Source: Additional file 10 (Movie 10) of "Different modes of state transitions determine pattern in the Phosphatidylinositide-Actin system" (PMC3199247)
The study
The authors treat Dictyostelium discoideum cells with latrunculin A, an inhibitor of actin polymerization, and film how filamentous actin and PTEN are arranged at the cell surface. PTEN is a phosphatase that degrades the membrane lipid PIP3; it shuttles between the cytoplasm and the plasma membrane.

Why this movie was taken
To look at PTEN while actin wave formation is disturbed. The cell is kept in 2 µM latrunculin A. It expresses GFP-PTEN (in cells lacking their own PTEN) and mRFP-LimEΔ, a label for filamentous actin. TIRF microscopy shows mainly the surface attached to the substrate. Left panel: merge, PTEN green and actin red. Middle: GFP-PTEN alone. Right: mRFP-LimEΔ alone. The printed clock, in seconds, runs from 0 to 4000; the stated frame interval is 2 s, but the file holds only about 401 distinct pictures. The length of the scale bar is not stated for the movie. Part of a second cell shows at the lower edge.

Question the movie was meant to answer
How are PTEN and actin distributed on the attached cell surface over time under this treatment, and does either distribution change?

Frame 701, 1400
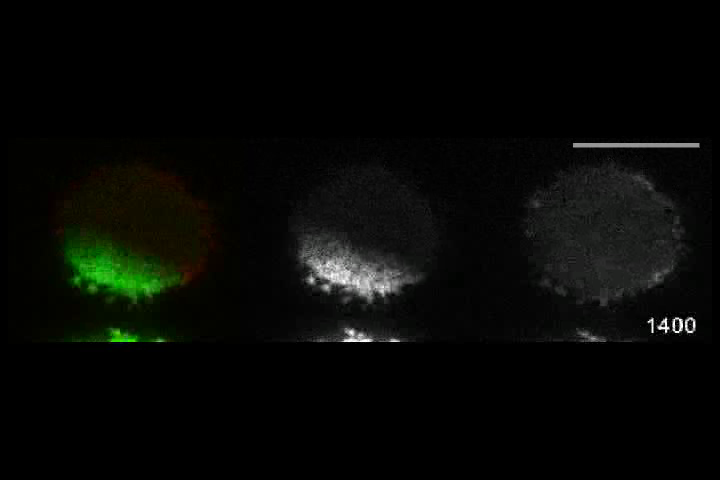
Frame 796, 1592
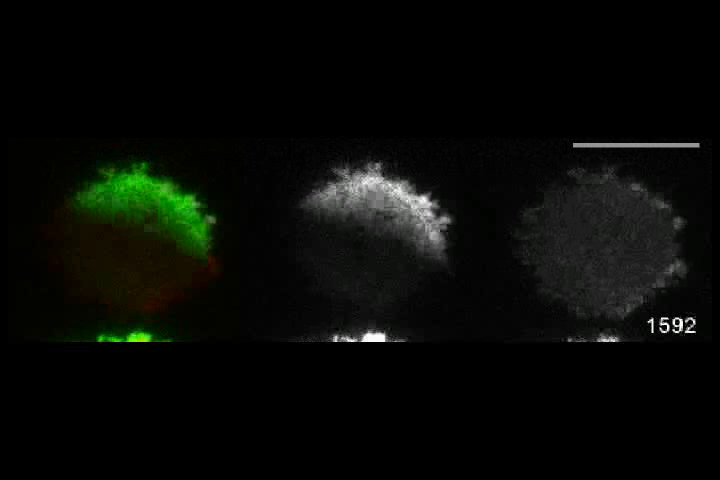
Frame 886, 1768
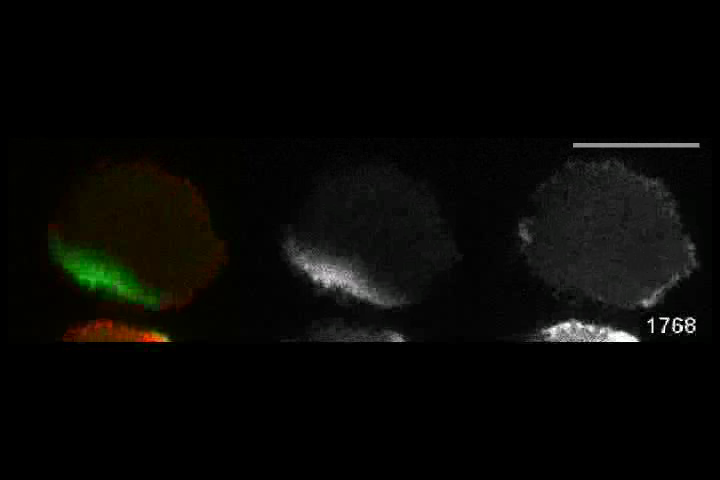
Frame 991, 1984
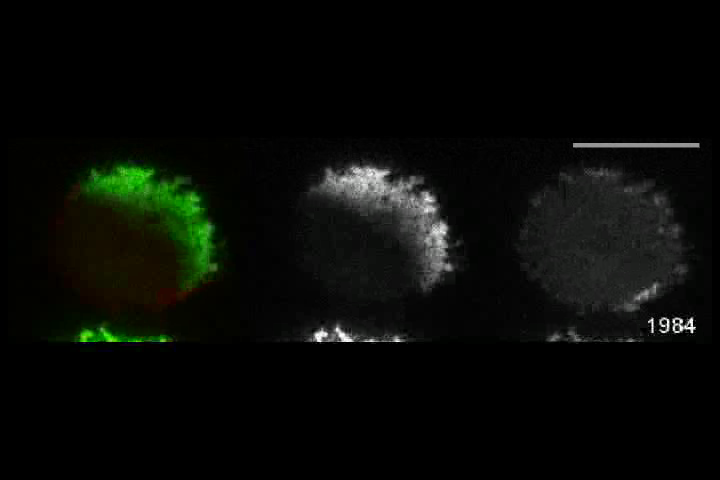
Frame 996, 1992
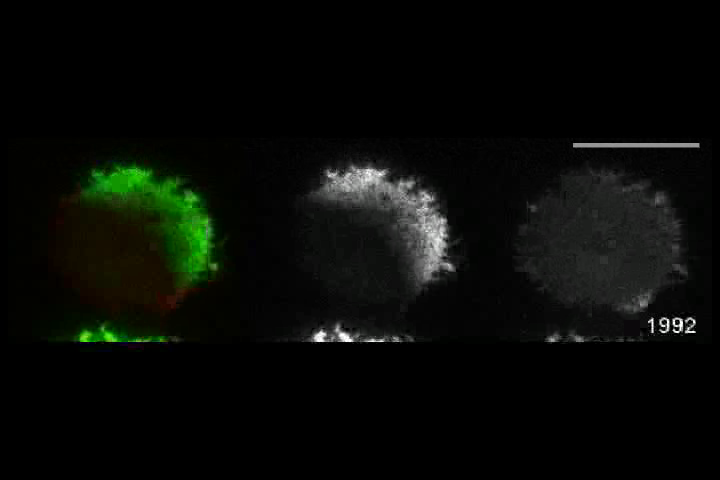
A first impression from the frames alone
Each new PTEN domain starts inside the pocket left PTEN-free when the previous domain was widest. Seen: the last depleted pocket (about 1256, 1464, 1616-1632, 2424 and 3424-3512 s) predicts the next site, often with almost no PTEN on the flanks between (1368, 1744, 2288 s). Inference: recently vacated membrane is refractory, so the longest PTEN-free part recovers first. Arrival over the free upper membrane is an alternative.

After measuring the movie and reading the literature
New PTEN patch starts in the last gap
In one drugged amoeba whose PTEN patch had stopped circling and begun to alternate between sides, 12 of 12 new patches began inside the gap left by the previous patch, but this is close to saying that they start on the opposite side, and the starting spot was never clearly the part of the gap that had been PTEN-free longest.

PIP3 was not imaged and no 3D time series exists for this cell, so the cause of the pattern is untested here. What can be tested is where each PTEN patch starts and how long that membrane had been empty.

In one latrunculin-treated Dictyostelium cell, a PTEN patch first circles the edge of the attached surface, then appears on alternate sides. In the alternating phase all 12 of 12 onsets fall inside the pocket left by the previous patch at its widest, with RMS distance 17-20° from its centre over three thresholds, against about 41° expected at random inside the pockets. The ring is almost dark in between in 10 of 12 cycles. The rule weakens at the turn from circulation: onset 872 s lies outside its pocket at threshold 28. In Movie 4, a recovering cell, four of five transitions are measurable and lie within 28°; one is approximate, and the fifth agrees only by eye.

The pocket is not shown to be special. The antipode of the previous onset predicts nearly as well, and the difference is significant at one of three thresholds. A smoothly turning axis does equally well, with the pocket closer in only 6-7 of 12. 'Starts in the pocket' is therefore close to 'starts on the other side without overlap'.

The proposed cause, longest-empty membrane recovering first, is not supported. No onset of 12 was in the top tenth of its pocket for PTEN-free time, and only 2-4 were in the upper half. Earlier-vacated membrane did not consistently refill earlier. Several results are less clean: onsets rank at the 70-73rd percentile round the whole ring; three pockets correlate at 0.76-0.99 at the lowest threshold, and the overall negative shift is not robust; the circulation control is what any travelling band would give; two Movie 4 onsets are mixed. A short dead-time or a hidden recovering variable remains possible. I infer a cell-wide alternating pattern, at about 60%.

The source paper already states the core: entry roughly opposite the previous one (Figure 4), the turn to alternation in this recording (Figure 7), little overlap, and entry from the perimeter as an extension of the free membrane (Figures 6, 8, 10). Figure 9, another cell under this treatment, is too short to bear on it. Later papers describe excitable PIP3 waves in such cells without testing PTEN return sites. What remains new is a count and a negative test in one cell.

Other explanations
1. Local refractory membrane, longest-free first (about 12%). For: no immediate reoccupation; whole-ring rank 70-73rd percentile; several positive pockets at threshold 22; one Movie 4 onset at 0.67-0.71. Against: 0 of 12 onsets above rank 0.9 in the pocket; no consistent positive vacate/refill order.
2. Entry from the free upper membrane (about 20% as what chooses the site; likely as the local source). For: half-rise near onset is typically earliest 8-16 px from the edge and later inward (median 8 s against 24 s at 32-48 px). Against a clean edge-first order: the outermost 8 px had median 16 s, and 88 s for onset 1920 s. Figure 6 shows PTEN continuous from the free to the attached surface, as static stacks of wave-forming cells, not this treatment. Not testable in TIRF, and silent on the angle.
3. Two slowly turning sites (about 8%, hard to separate from the best explanation). For: the smooth axis does as well as the pocket. Against strictly fixed sites: two-back RMS 42°, though the paired difference is p = 0.03, 0.08, 0.15.
4. Artefact (<2%). Neighbour light, the black frame and compression cannot make 12 of 12 at three thresholds.

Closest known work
PMC3199247 (opened, source) is nearest: same recording, alternation, opposite entry, non-overlap. What is left: the angular count (12 of 12) and a negative test of vacancy time, one cell.
PMC11079865 (opened, passages): model of PIP3 waves on adherent cells, inhibitory wave tail, restitution, secondary waves along the contact line; PIP3 direction and speed, not PTEN entry angle.
PMC8479871 (opened, passages): 3D PIP3 phase maps in actin-inhibited cells, pinning at the contact perimeter, reversal of wave direction, refractory period setting speed; no test of where PTEN returns.
PMC6432713 (opened, passages): excitable Ras/PIP3/PTEN travelling waves in latrunculin; no pocket rule.
PMC6203803 and PMC3854456 (abstract openings in search only): PTEN-PIP3 mutual inhibition; Min pole-to-pole alternation as analogue.
Arai et al. 2010 and Taniguchi et al. 2013 are cited there but were not returned by the searches and not read.

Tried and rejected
- First kymograph lost bins at the top; redone with a fixed band.
- Correlation of pocket shift with onset shift (rho 0.89, 0.84 at thresholds 28, 36; 0.42, p = 0.17 at 22) not used: both subtract the same previous onset.
- Same-side shuffle (RMS 50°, p < 0.001) does not prove a pocket rule: slow axis drift alone would give it.
- My earlier claim that the pocket follows the drifting axis better than alternatives did not survive the leave-one-out axis test; probability lowered.
- In-pocket percentile first computed without handling ties (0.25-0.32); with mid-ranks and three leads 0.26-0.35.
- Movie 4 component at 332° (about 480-500 and 1008 s) is the touching neighbour; 501-564 and 1065-1083 s are black frames.
- A faint LimE rim at the PTEN margin, converging on the pocket about 190 s before onset (picture), was not tested.

